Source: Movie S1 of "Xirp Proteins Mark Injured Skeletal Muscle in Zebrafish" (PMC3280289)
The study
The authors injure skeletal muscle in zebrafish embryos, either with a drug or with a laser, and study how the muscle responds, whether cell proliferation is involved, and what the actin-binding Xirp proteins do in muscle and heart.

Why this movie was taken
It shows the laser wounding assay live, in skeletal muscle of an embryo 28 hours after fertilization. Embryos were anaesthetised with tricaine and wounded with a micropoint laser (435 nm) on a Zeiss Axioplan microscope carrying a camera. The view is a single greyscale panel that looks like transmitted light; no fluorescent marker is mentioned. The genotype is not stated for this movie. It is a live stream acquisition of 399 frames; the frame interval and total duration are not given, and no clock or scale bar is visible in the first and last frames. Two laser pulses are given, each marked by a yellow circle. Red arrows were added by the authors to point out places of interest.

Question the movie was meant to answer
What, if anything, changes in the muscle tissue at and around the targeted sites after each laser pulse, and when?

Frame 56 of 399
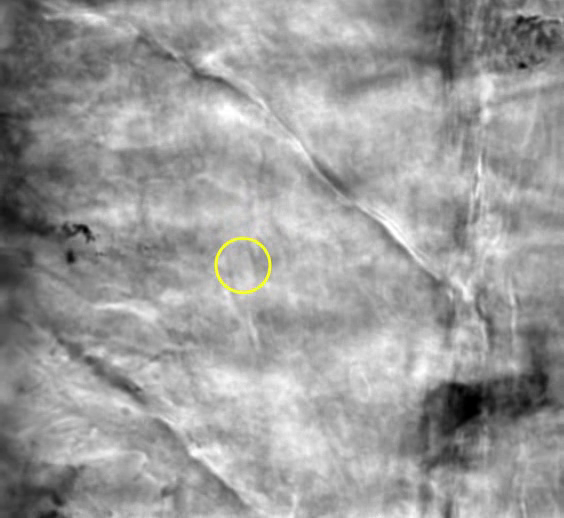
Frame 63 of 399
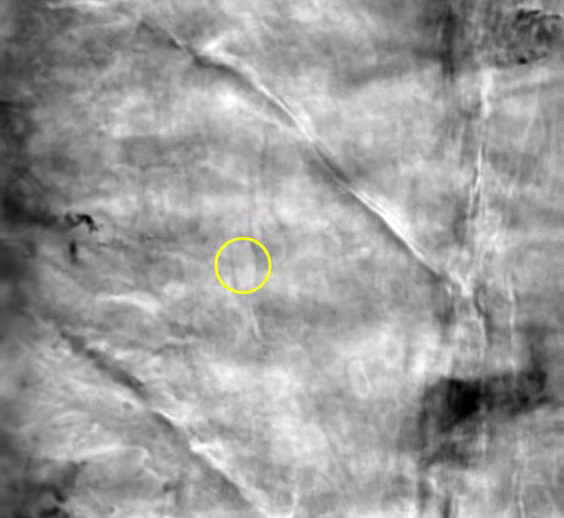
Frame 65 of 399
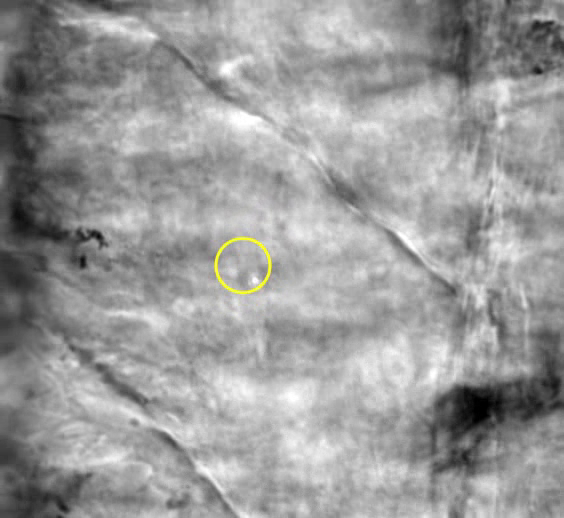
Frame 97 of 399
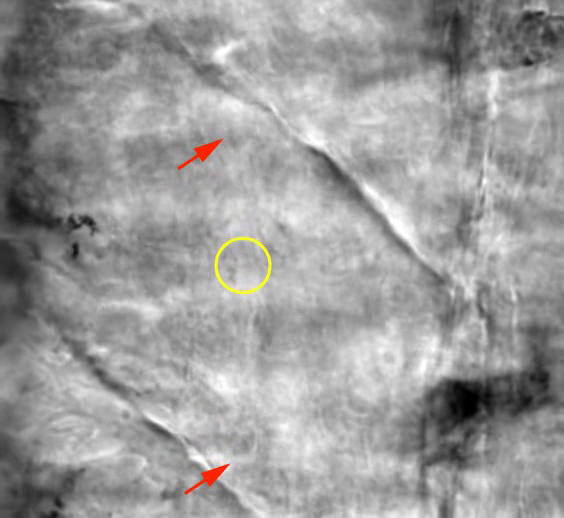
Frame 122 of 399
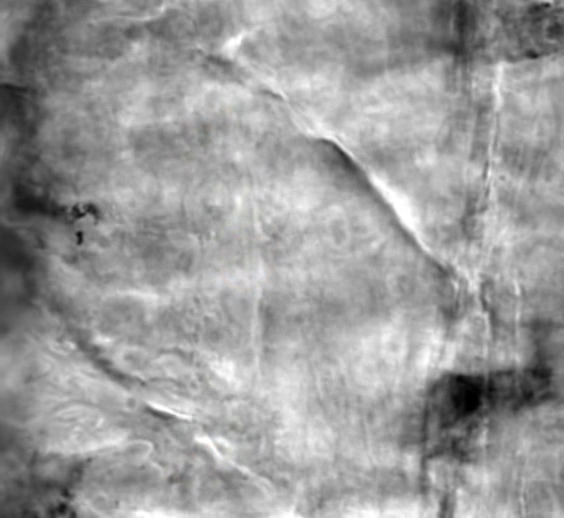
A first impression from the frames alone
Two boundaries leave the hit in opposite directions, slow down, and end near the fibre attachments. Seen: after the second pulse, dark-edged boundaries marked by the authors' arrows separate along the fibre axis, fast at first and then slowly, and come to rest close to the two septa while neighbouring tissue only drifts. Inference: this may be elastic recoil of cut ends, a calcium-driven hypercontraction wave, or a front of myofibril breakdown. These predict different behaviour: recoil should carry material with it, a wave should pass through material that stays put, and diffusing calcium should slow roughly with the square root of time. The paler, smoother track behind the near-side boundary fits content being withdrawn. Established: membrane rupture lets calcium in and can cause hypercontraction. The arrows were placed by hand, so they are not an independent measurement of speed.

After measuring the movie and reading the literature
Laser-cut muscle fibre ends pull back both ways
After the second laser hit on one zebrafish muscle fibre, two edges moved apart along the fibre toward its two attachments; the authors themselves call this myofibril retraction, and the movie cannot show what drives it.

When a muscle fibre is cut between its two attachments, its contractile material can be expected to pull back toward both. The first reader saw this after the second laser pulse and asked whether it was recoil, a calcium-driven wave, or breakdown.

The movement is real, but the count is small: two edges of one fibre, after one of two pulses, in one movie. The pulse is at frame 64. The tissue drifts 16-26 px upward over the relevant frames. After removing this with patches outside the track, two dark edges remain in strips without arrow bodies, moving in opposite directions, and are missing from strips on either side. The upper edge goes from y=194 at frame 74 to about 133 by frames 110-120, the lower from 418 to 458 by frame 104. Edge contrast along these paths clearly exceeds that of control columns, though the time-reversed control on the lower side is noisy. The upper edge finishes some 10-15 px from its septum, the lower about 40 px from its own (read by eye).

"Fast at first" is mostly unseen: by frame 72 the arrows are already about 200 px apart, and frames 64-71 are disturbed by a twitch and refocus. In the followed part the upper edge slows modestly (1.75 to 1.17 px/frame) and does not separate exponential from square-root motion. The lower edge prefers exponential slowing in the four of six strips where tracking held. That speaks mildly against calcium diffusion as the timer and fits recoil or contraction.

Whether material ahead of the edge moves would separate recoil from a front. Texture there barely shifts, but a sensitivity test showed that a moving fibre supplying less than about 40-75% of the texture variance, depending on place, would be missed. I therefore do not use it to decide. Streaks behind the upper edge do curve toward its attachment.

Seen, then: two edges retreating and slowing. Untested: their cause. My best guess is hypercontraction of both stumps, perhaps after quick recoil, at about even odds, with no calcium or sarcomere label to test it.

The source paper already reports the event: its movie legend says the arrows mark "the retraction of myofibrils at both ends". The laser-injury figures (1, 4, 5, 10) do not plot it. Recoil and lesion-triggered contraction are described in fly myotubes (PMC5399620), and contraction after large laser lesions in zebrafish myofibres in PMC5031802. This is a confirmed, known observation with an unresolved cause.

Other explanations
1. Passive viscoelastic recoil of cut ends (about 30% as main driver). For: opposite directions, slowing; exponential beats square root for the lower edge in the 4 of 6 strips where the trace holds, under both filters (SD 0.8-2.2 against 1.3-3.4 px); Drosophila myotubes recoil when cut (PMC5399620). Against: weeks of argument aside, only its slow, sustained course, which cannot be put in seconds.
2. A front of breakdown or contraction passing through stationary material (about 15%). For: texture ahead of the edge moves only 0-1 px (y=125-145, frames 72-90). But my sensitivity test shows that a layer moving 6 px would be missed unless it carried about 40% of the texture variance at y=145, 50-60% at y=450-470 and 75% at y=125, so this evidence is not decisive. Against: streaks behind the upper edge curve toward the septum.
3. Spread of calcium with the square root of time. Upper edge: not separable (SD 1.65 exponential, 1.78 square root, 2.06 linear). Lower edge: disfavoured. Square-root fits forced through the hit site fail (8.7 and 22.7 px), but a damaged starting zone would break that test.
4. Drift, refocus or arrow artefact (under 5%): drift correction and control columns speak against it.

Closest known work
Nearest: PMC3280289 (source, opened): same event in the same movie, named by the authors. What is left as new is only the drift-corrected tracing of the two edges.
- PMC5399620 (passages read): laser-cut Drosophila abdominal myotubes; both halves recoil within the first second, and at 46 h lesions raise calcium and cause contraction. Differs: fly pupa, fluorescent, with kymographs and GCaMP.
- PMC5031802 (passages read): laser-lesioned zebrafish myofibres; larger lesions lead to secondary calcium influx, contraction and cell death. Differs: fluorescent repair-patch study (4-5 dpf in one imaging passage); the passages read do not track two edges.
- PMC10499977 (not opened; abstract seen): hypercontraction attributed to calcium influx after membrane damage.

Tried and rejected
- Arrow positions as data: hand placed and held for several frames (f83-85, f104-108).
- Raw template scan: contaminated by arrow bodies at x=195-215; repeated with those columns excluded and static background removed.
- Traces that locked onto static bands: x=250-260 and x=234-242, the whole lower retrace in a check, and strips x=236-242 and 246-254. In a check the failed lower trace was best fitted by a straight line; I do not use it, but it shows that the kinetics depend on a narrow strip.
- Stillness ahead of the edge as evidence for a front: withdrawn as decisive after the sensitivity test.
- Stopping "tens of px short of both septa", in my first draft: corrected to about 10-15 px above and 40 px below.
- Later roughening of the wound area (texture SD 9.2 to 15 upper, 10 to 15.7 lower, while controls fall): real but outside this finding.

